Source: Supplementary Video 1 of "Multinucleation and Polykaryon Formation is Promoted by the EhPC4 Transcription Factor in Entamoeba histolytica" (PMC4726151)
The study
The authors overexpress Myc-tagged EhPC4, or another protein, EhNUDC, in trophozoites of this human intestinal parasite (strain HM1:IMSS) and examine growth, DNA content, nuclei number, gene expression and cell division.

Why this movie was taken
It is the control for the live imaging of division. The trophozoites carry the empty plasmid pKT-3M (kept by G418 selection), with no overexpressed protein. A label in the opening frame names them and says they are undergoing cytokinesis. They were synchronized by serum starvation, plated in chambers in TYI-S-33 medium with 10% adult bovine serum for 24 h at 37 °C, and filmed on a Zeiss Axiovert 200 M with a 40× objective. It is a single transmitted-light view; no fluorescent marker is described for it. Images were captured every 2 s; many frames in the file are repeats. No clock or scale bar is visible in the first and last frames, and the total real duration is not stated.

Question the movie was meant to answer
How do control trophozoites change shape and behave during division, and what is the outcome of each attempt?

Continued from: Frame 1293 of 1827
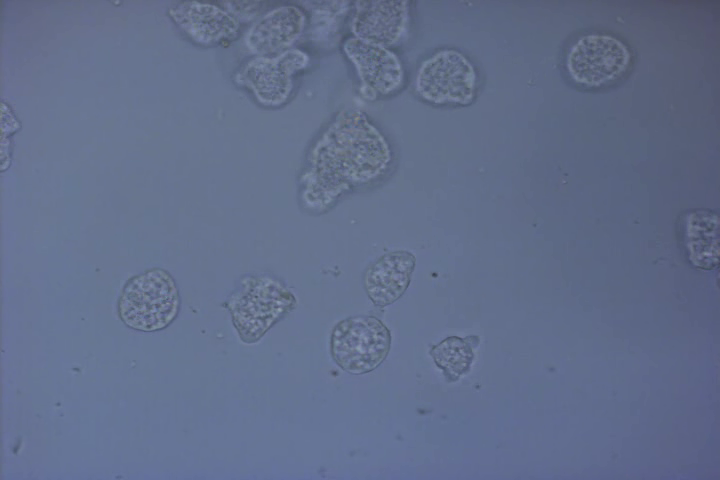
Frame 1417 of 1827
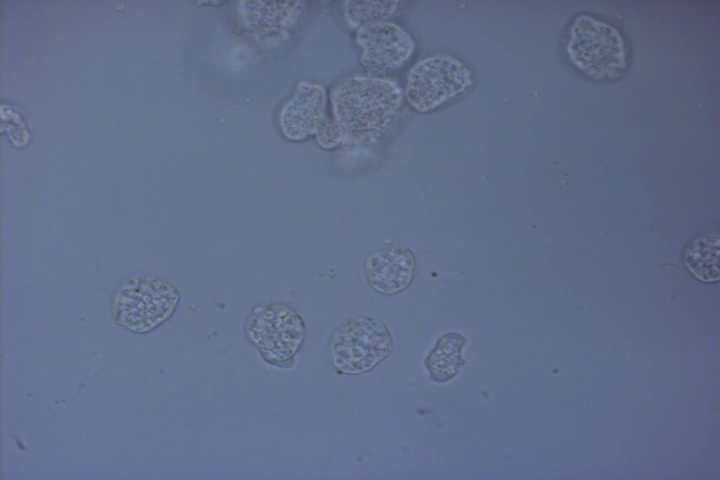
The cluster pair finally parts, the best evidence so far for completed abscission. The pale bridge thins to a thread less than a tenth of the middle body's width, with the dark granule now in its middle, while the upper body alternates between angular and elongated shapes above it. At the end the thread gives way between two successive images, a step of 2 s if they are stored at the capture rate. The upper body's pointed base rounds up at once, and the gap roughly doubles. Slow thinning followed by this sudden recoil fits a bridge under tension breaking. No third cell touches it, as in the unaided severing that makes up nearly half of recorded divisions in other work [PMC2659751]. Cytoplasmic continuity was never shown directly, so a long-lived adhesion letting go remains possible.

The central cell advances into the upper group, its ruffled uroid trailing and blurring, probably as it lifts off the floor. The neighbour on its left arrives dumbbell-shaped, then fills out its waist, again pseudopod flow rather than furrowing. A small granular lobe now sits between these two cells; its owner is unclear. The small cell lengthens, compacts and lengthens again, still separate.

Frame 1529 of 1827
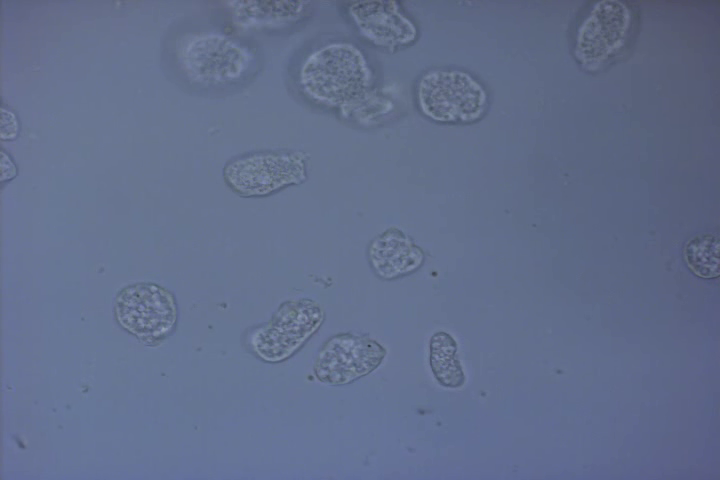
The separation of the cluster pair holds, so these cells are now behaving as two independent amoebae. The gap between the upper and middle bodies widens with no visible strand, unlike the earlier near-point junction that refilled. The upper body covers only about 70% of the middle body's area, so if they are daughters the division was unequal, which is common in this amoeba [PMC2659751]. The upper body pushes a knob from the side facing away from its former partner, briefly on a narrow neck, then fills and absorbs it. The middle body becomes bilobed, then a tapered oval shifted farther off. This strengthens completed separation, probably without help from a third cell, but cannot by itself exclude two adherent cells letting go.

The granular lobe beside the central cell fills from that cell's left neighbour, so it was the neighbour's pseudopod. The neighbour then throws out another lobe, becomes dumbbell-shaped, closes its waist and crawls away as one elongated cell with a ragged rear, probably a uroid, so its two lobes were not daughters. The central cell turns while its own ruffled uroid trails. The cell left of the middle body elongates and ends with a shallow waist, still undecided.

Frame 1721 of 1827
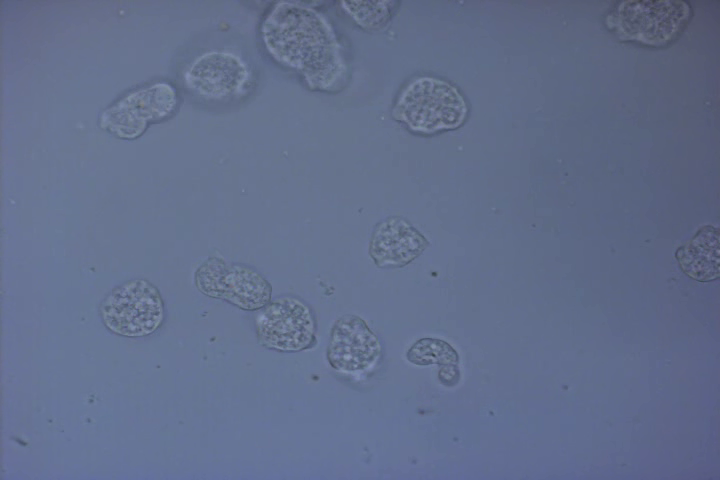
The trophozoites are still driving endoplasm through narrow waists, and no new division is completed. The ragged-rear cell shows it best: it turns and pinches into a dumbbell of two nearly equal granular lobes, then fills the waist within a short interval. Its tuft stays on one lobe throughout, so these were a front and a rear. It then crawls toward the cell left of the former middle body, gains another waist and ends touching it, which is contact between separate cells. That neighbour's shallow waist has vanished as it rounded, so it was not a furrow.

The former cluster pair stays apart, each cell reshaping independently, which strengthens lasting separation but still cannot prove cytokinesis. The small cell rounds, forks, then curves with a round knob on a narrow neck. Unequal size and recent branching favour a pseudopod or uroid, though its outcome is open. The central cell's ruffled uroid broadens into a tapering, granular rear, probably refilled by endoplasm. A cell arriving from the left edge also ends waisted, undecided.

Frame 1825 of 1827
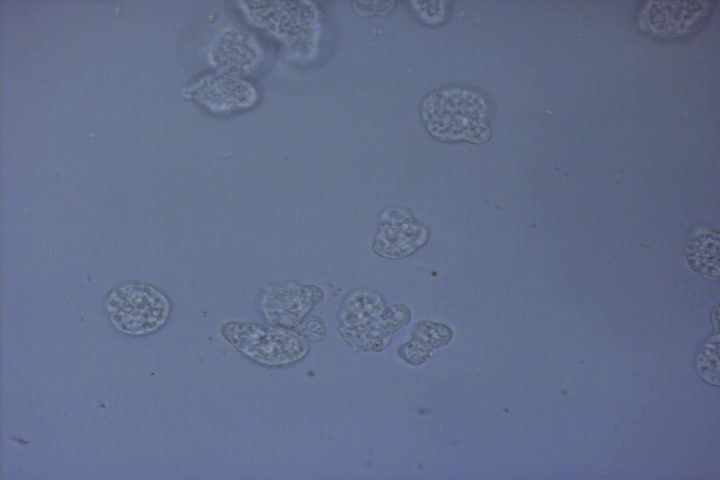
The trophozoites end the movie still crawling and reshaping, and no new division is completed. The ragged-rear cell fills its waist and slides against its neighbour, so their joined outline is overlap between cells that met separately. A small round granular lobe now sits between them, its owner unclear; a new pseudopod is likelier than a daughter. The small cell reabsorbs its necked knob, becomes compact, then ends dumbbell-shaped, so the knob was a temporary protrusion. The left-edge cell closes its waist, tapers to a persistent tail and presses under its neighbour; its brief second lobe also fills in, again arguing against a furrow.

The former cluster pair stays apart to the end, each cell budding new lobes. It remains the best evidence for completed division, probably unequal and unassisted, because a pale bridge thinned, snapped and was not replaced; proof of a shared origin is missing. The small cell's earlier release was probably an adherent neighbour letting go. A two-lobed profile at the right edge stays unresolved.

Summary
*Entamoeba* trophozoites crawl when actomyosin pressure drives granular endoplasm into new pseudopods, while folded membrane gathers in a rear uroid. In other work, the two halves of a dividing cell pull apart until a thin cytoplasmic bridge is severed, with or without a helper cell [PMC2659751]. Each image is held for six file frames, so at one image per 2 s the movie covers about 10 min.

From frame 1 onward, most waists and clefts were reversible; the first apparent furrow had vanished by frame 113. One finely granular cell crawled round the cluster, left it by frame 473 and pinched into two lobes again and again, always refilling. Collisions at frame 417 and later made separate amoebae resemble joined daughters.

Two coarsely vacuolated bodies in the cluster were joined by a neck from the early frames. It narrowed almost to a point (541–553), refilled (by 625), broadened (by 1001), then became a pale, vacuole-free bridge (by 1169). The bridge thinned from about a quarter of the larger body's width at 1213 to less than a tenth, and snapped between 1413 and 1417. The two cells stayed apart to 1825. A small neighbour came free at about frame 537.

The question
The movie answers this partly. Control trophozoites crawl, fork and form temporary waists, which refill as endoplasm moves (frames 113, 269, 1105, 1721). There is one convincing attempt, the cluster pair, and its probable outcome is two separate, unequal cells; the smaller covers about 70% of the larger one's area. The pale bridge lasted roughly 80 to 100 s before it broke, and the whole joined phase lasted at least about 8 min, because it was already under way at the start. Two other amoebae touched the neck earlier, but none touched it when it broke, so help is not evident. The small cell had its own sharp outline before release and was probably an adherent neighbour. I saw no fusion after an attempt. Nuclei, cytoplasmic continuity and a shared origin are not shown, and one event gives no success rate.

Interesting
First, the neck closed almost to a point and refilled (frames 553, 625) before the final thinning. Endoplasm may reopen a bridge when traction drops, so abscission may need tension to be sustained. The shape changes are clear, their cause is not. Photobleaching a cytoplasmic reporter in one body would test continuity, and labelled actin and myosin II would show contraction.

Second, a small dark granule sat on the neck from about frame 1001 to 1413 while vacuoles moved around it, ending in the middle of the thread. It may mark a fixed constriction site, or be debris stuck to the cortex; I am unsure which. Labelled septum or cortical proteins, with a membrane dye, would distinguish these.

Third, the central cell's uroid usually stays at the rear through turns, but none is visible at about frames 609–681, and it then returns on a different side. Rear polarity may therefore be stable but resettable, although focus hides part of this. Imaging myosin II during forced turns would test it.

